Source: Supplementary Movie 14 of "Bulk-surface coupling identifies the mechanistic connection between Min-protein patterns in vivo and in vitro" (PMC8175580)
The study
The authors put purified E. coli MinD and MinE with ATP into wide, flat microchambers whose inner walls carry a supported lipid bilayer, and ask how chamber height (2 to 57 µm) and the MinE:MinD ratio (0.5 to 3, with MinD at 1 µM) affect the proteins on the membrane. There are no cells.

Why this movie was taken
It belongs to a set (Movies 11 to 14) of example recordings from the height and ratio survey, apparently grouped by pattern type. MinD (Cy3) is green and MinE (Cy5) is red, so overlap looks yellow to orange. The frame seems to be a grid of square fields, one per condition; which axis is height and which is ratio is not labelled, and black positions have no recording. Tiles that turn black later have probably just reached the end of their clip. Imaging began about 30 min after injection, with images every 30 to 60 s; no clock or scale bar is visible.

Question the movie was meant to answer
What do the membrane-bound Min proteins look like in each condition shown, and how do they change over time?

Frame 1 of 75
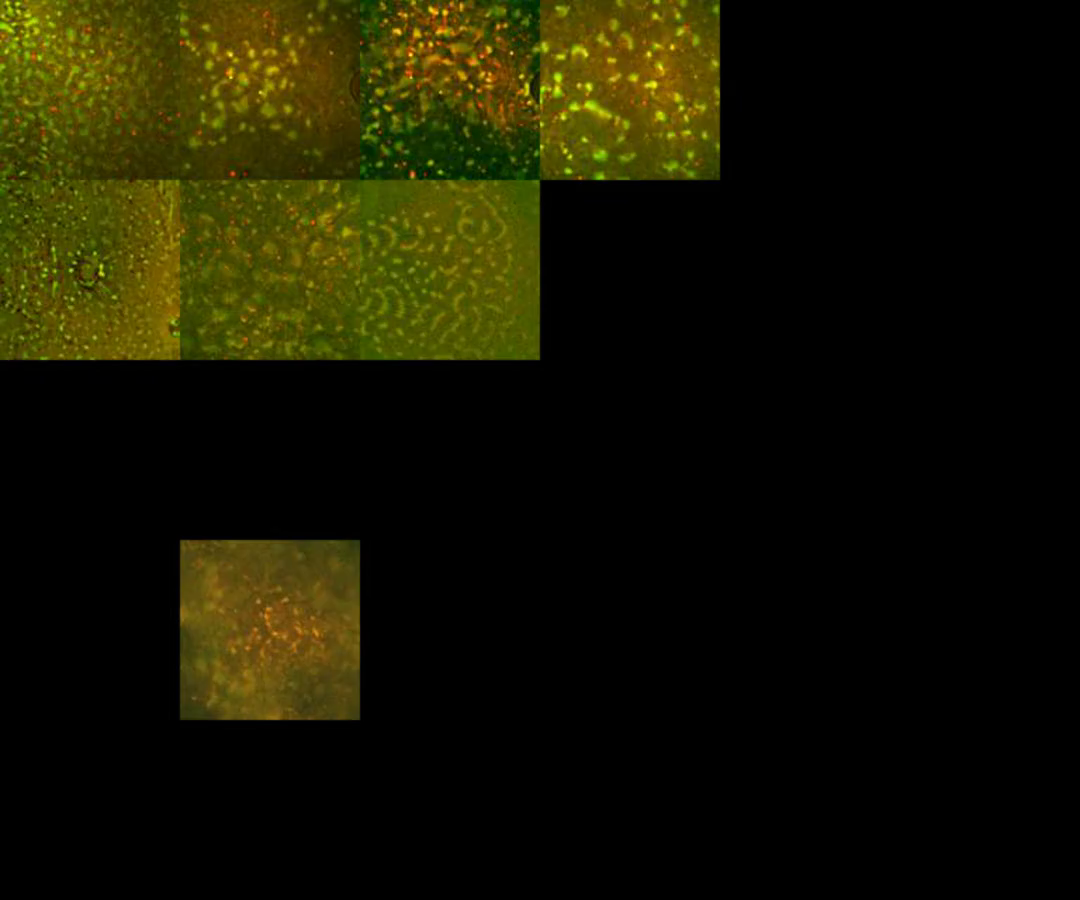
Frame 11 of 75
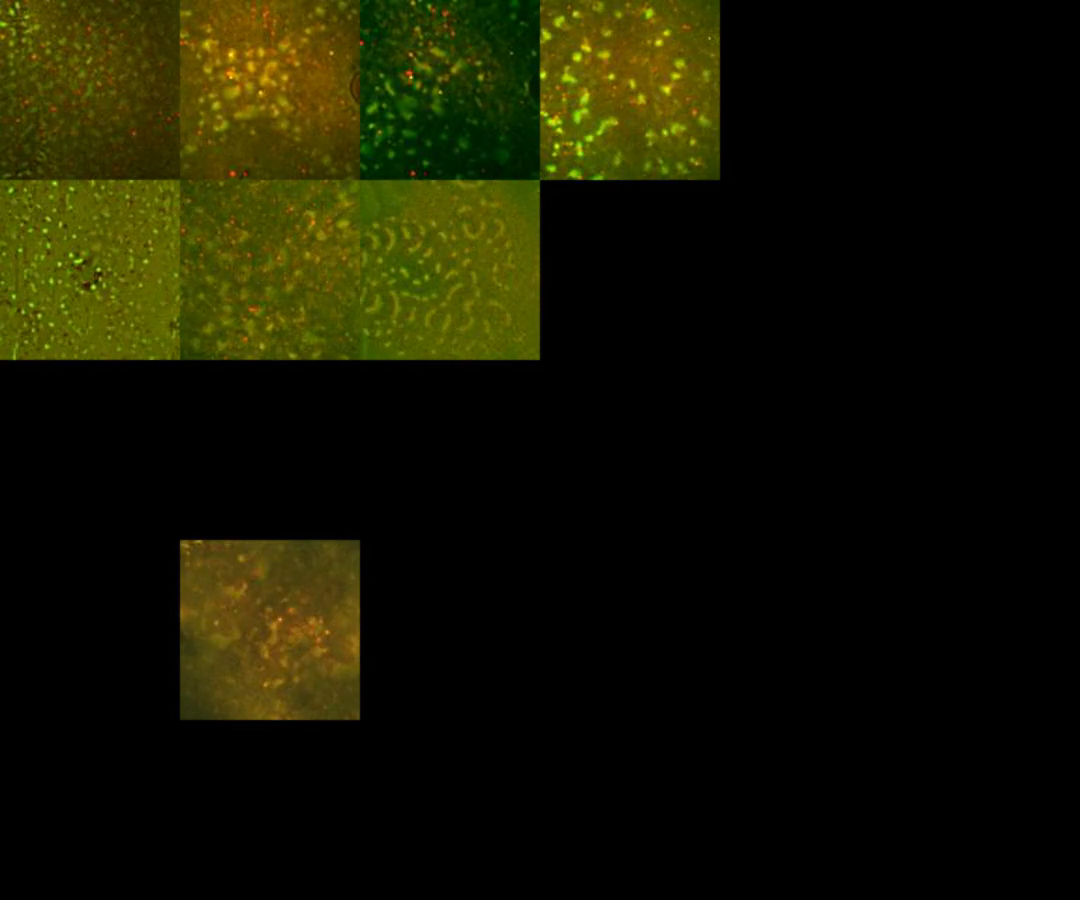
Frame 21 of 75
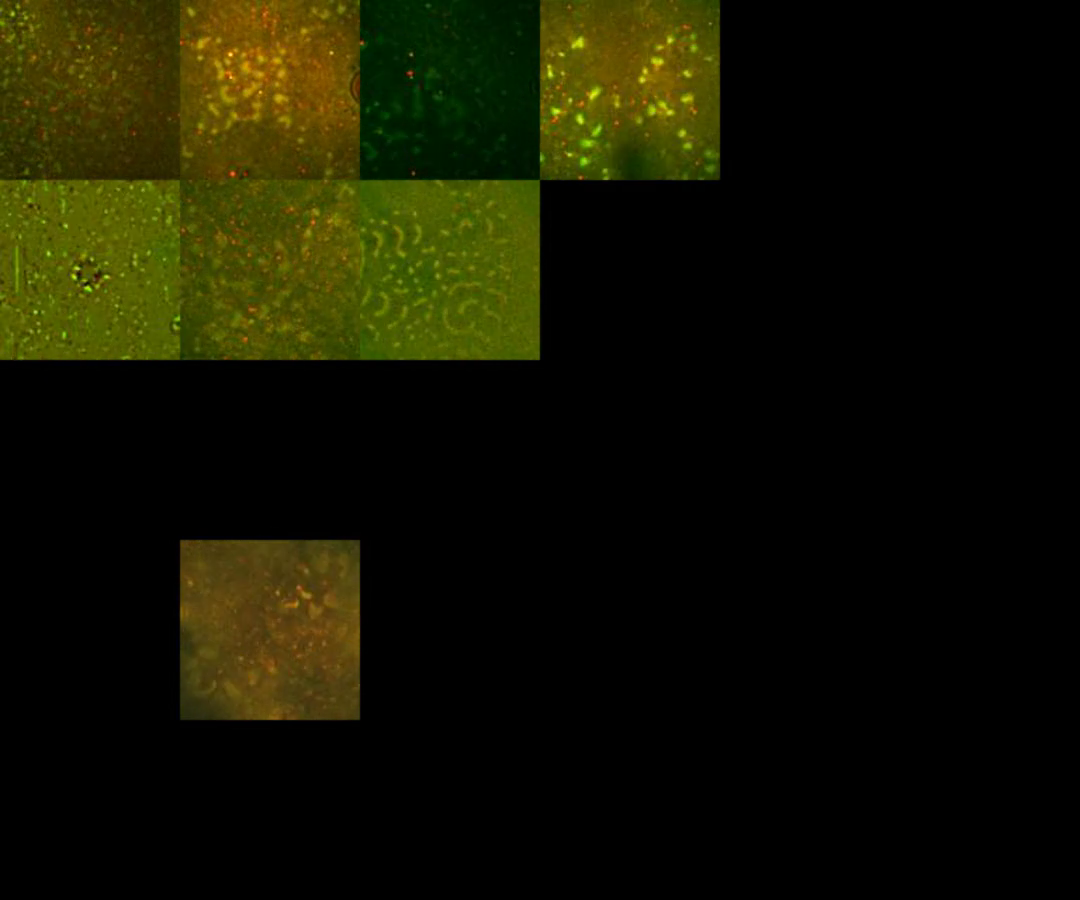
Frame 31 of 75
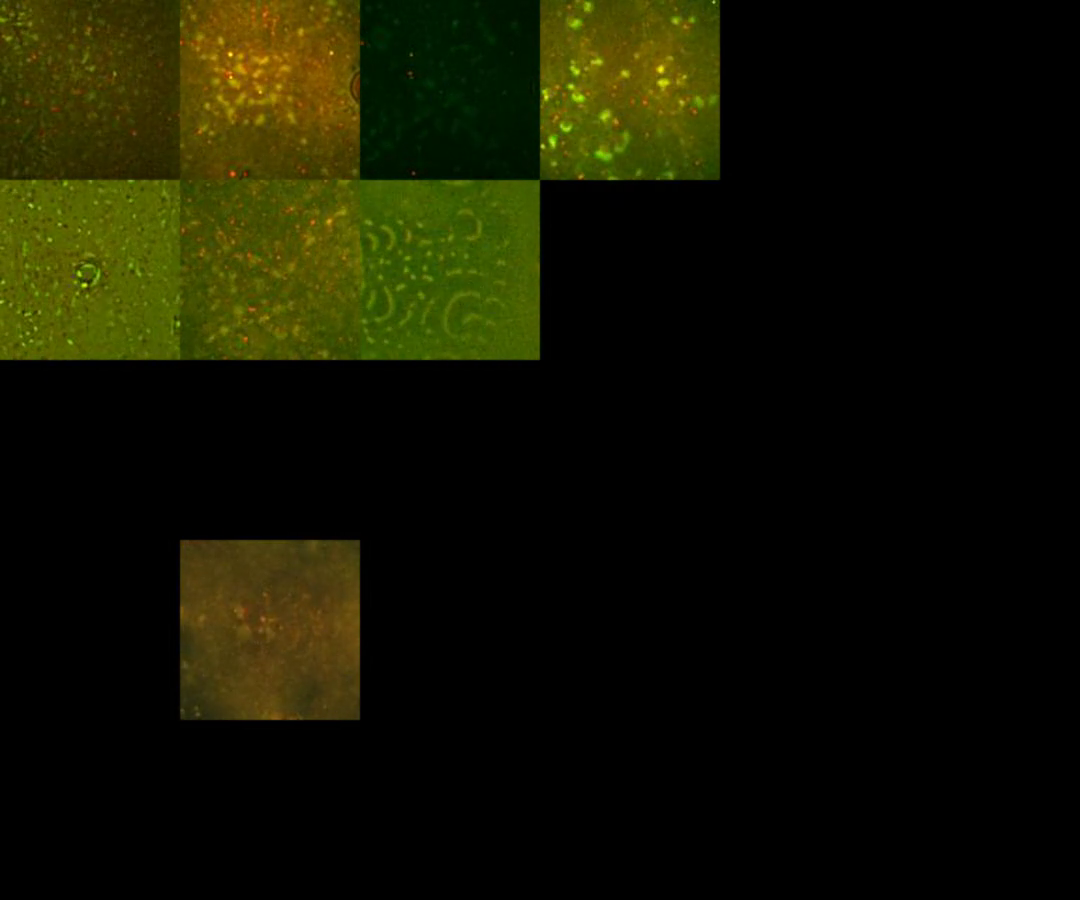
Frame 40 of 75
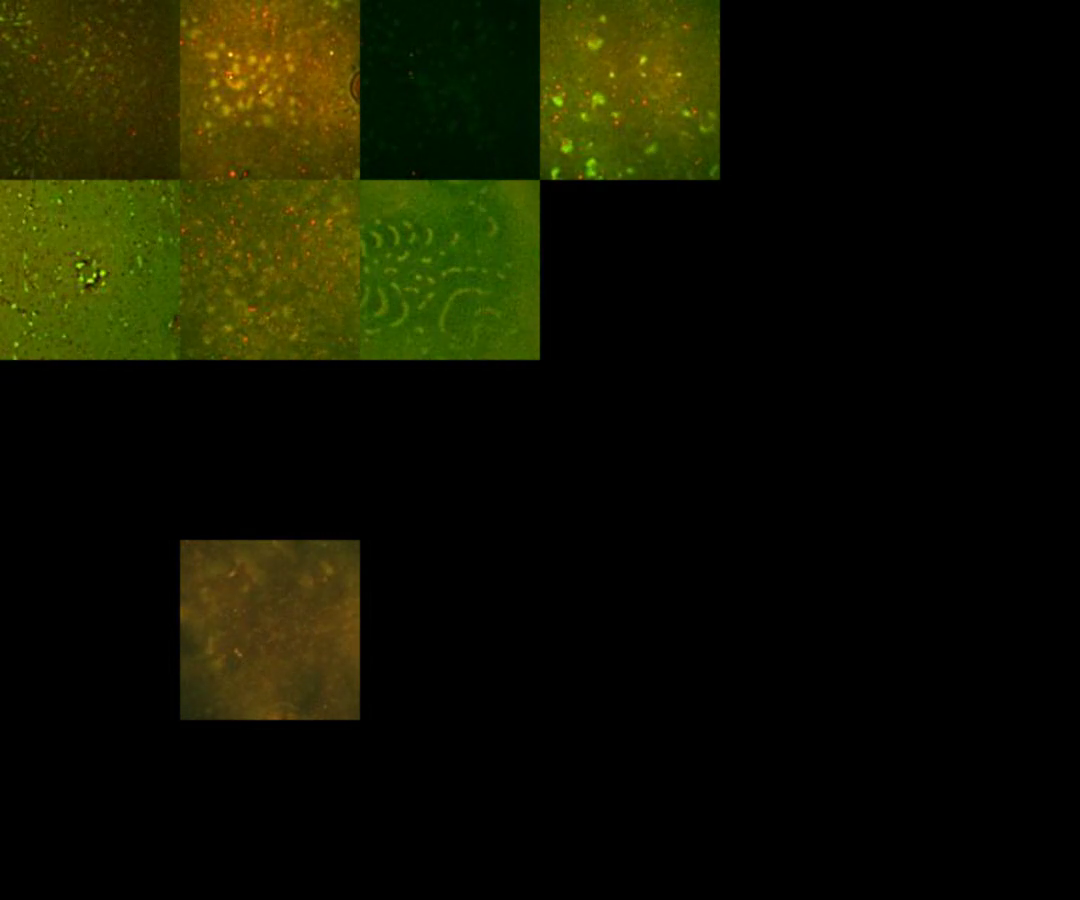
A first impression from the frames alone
Dots, crescent trains and a spiral persist side by side in one chamber at one nominal condition. Seen: the central area keeps small dots for about 40 images, while crescents recur near the left edge and a curled front forms at the lower right. Neither form takes over the other. The dotted zone looks MinD-richer than its surroundings, most clearly in frame 15, where it is a rounded area set off from a more MinE-rich background. Inference: the chemistry could be multistable, with history choosing the pattern, or a lateral difference in MinE:MinD or bilayer could hold each form in place. The background assigns one pattern type per condition, so stable coexistence is worth a second look.

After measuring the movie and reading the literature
Broken Min waves leave crescents beside dots
In one recording of bacterial Min proteins in a flat chamber, long curved fronts keep to a few lanes while short moving fragments fill the rest, which fits the broken-up spiral waves the authors already describe; the apparent MinD-rich centre is a dip in the MinE channel that later reverses.

One recording was available, and no front could be followed while breaking, so the mechanism below is inferred.

What is seen: short MinD fragments and long crescents share the field from frame 1 to 40. Segments are about 6-8 pixels long (length-weighted) in the centre and 13-24 in the two left lanes. Early and late length maps agree at r = 0.94 over 27 cells. That part of the first reading holds.

Three parts change. There is no discrete dotted centre: 162 of 1946 short segments lie in the central oval. The pattern is not fixed: fragments turn over between images, and the lower-right curl becomes clear only near frame 13. The MinD-rich look is a dip in red MinE background with flat green. It is 0.74 of its surround near frame 15 and as much as 1.16 by frame 36, and follows the tile's mean red level, while fragments remain. The movies were normalised, background-subtracted and flat-fielded, so colour is not a protein ratio. Processing may cause the reversal, but a simple flat-field prediction missed the crossing level, and the oval is particular to this tile.

Crescent lanes nearly alternate between images, so direction, speed and true period are unknown. The short shapes themselves are present in single images.

The best explanation, about 70%, is one family of travelling or spiral waves broken into segments. Lengths fall off without a gap, and the one other recording at this nominal condition shows unbroken waves with similar alternation. Several measurements pull the other way: a mixture model rejects a single simple length population, two lane edges are steep, and cells with longer segments have higher apparent frequency (rho 0.57, 28 cells). These leave room for two local states, which only perturbation could test. Static dark arcs do not mark the lanes (rho -0.19).

The authors already say that near the travelling-wave regime segmented waves emerge by segmentation of the spiral front, and Supplementary Figure 9D shows this field with dots and crescents. Their measured multistability is between repeats; coexistence in Figure 4 concerns phase between membranes at another ratio. Left undescribed are the stable lanes and the frequency difference, in one recording near the sampling limit. Faster imaging with raw MinE intensity and a bilayer image would decide. The finding is mostly in the source; interest is low.

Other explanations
1. Two locally stable patterns, history choosing. About 12%. For: persistent layout, two steep lane edges, mixture result and frequency difference; the paper finds different patterns between repeats. Against: no gap in lengths, dots throughout the field, curl developing during recording. Needs perturbation: cannot be run.
2. Lateral MinE:MinD difference holds each form. About 8%. For: the oval dip is peculiar to this tile (slope oval/ring 0.59; four tiles 0.92-1.06; a fifth, -2.58, uninterpretable). Against: it reverses while fragments remain, green is flat, and 92% of short segments lie outside it. Ratio not measurable after the stated normalisation, static subtraction and flat-fielding. Processing is a plausible, unproved cause of the reversal: simple flat-fielding predicted crossing near mean red 73, observed 63.
3. Bilayer or chamber defects pin the lanes. About 5%. Static dark arcs appear in both channels (pixel correlation 0.77), but arc strength does not follow segment length (Spearman -0.19, p = 0.33, 28 cells). No bilayer image exists.
4. Dots as a sampling artefact. About 5% or less: each single frame shows the short shapes; only their motion is aliased.

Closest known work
Nearest opened: PMC8175580, the source. Same: this field and spiral-front segmentation. Left as new: the lengths map, fixed lanes, and the lower apparent frequency of fragmented zones, in one recording. PMC9883515 (opened, passages): Min multistability and hysteresis of direction under flow; no dots beside spirals in passages returned. PMC5217063 (opened, passages): Min spirals and waves selected by chamber geometry. PMC5473585 (opened, no match). PMC4923923 (search abstract only): multistable Min patterns in shaped cells. Ivanov and Mizuuchi 2010, Vecchiarelli 2016 (amoebas) and Vanag and Epstein 2003 (segmented spirals) are cited by the source or its review file; not found open in my searches, not read.

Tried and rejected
Wrong tile coordinates in checks, corrected. Window cross-correlation velocity: ambiguous, no speed given. Ratio map: dropped after the red pattern reversed. Shared vignette as sole cause: slow red modes of other tiles correlate -0.12 to 0.64, none checked has the oval. Segment contrast red/green, about 1.0-1.1: not meaningful after channel scaling. Static-arc pinning: no relation. Detector control: 21.5% of segments over 20 px in Movie 11's same-condition tile against 2.9% here. Against uniqueness: another Movie 14 tile (E:D 0.75, 6 um) gave 3.6% over 20 px and the six remaining tiles 0.2-1.4%; these were not mapped for lanes.

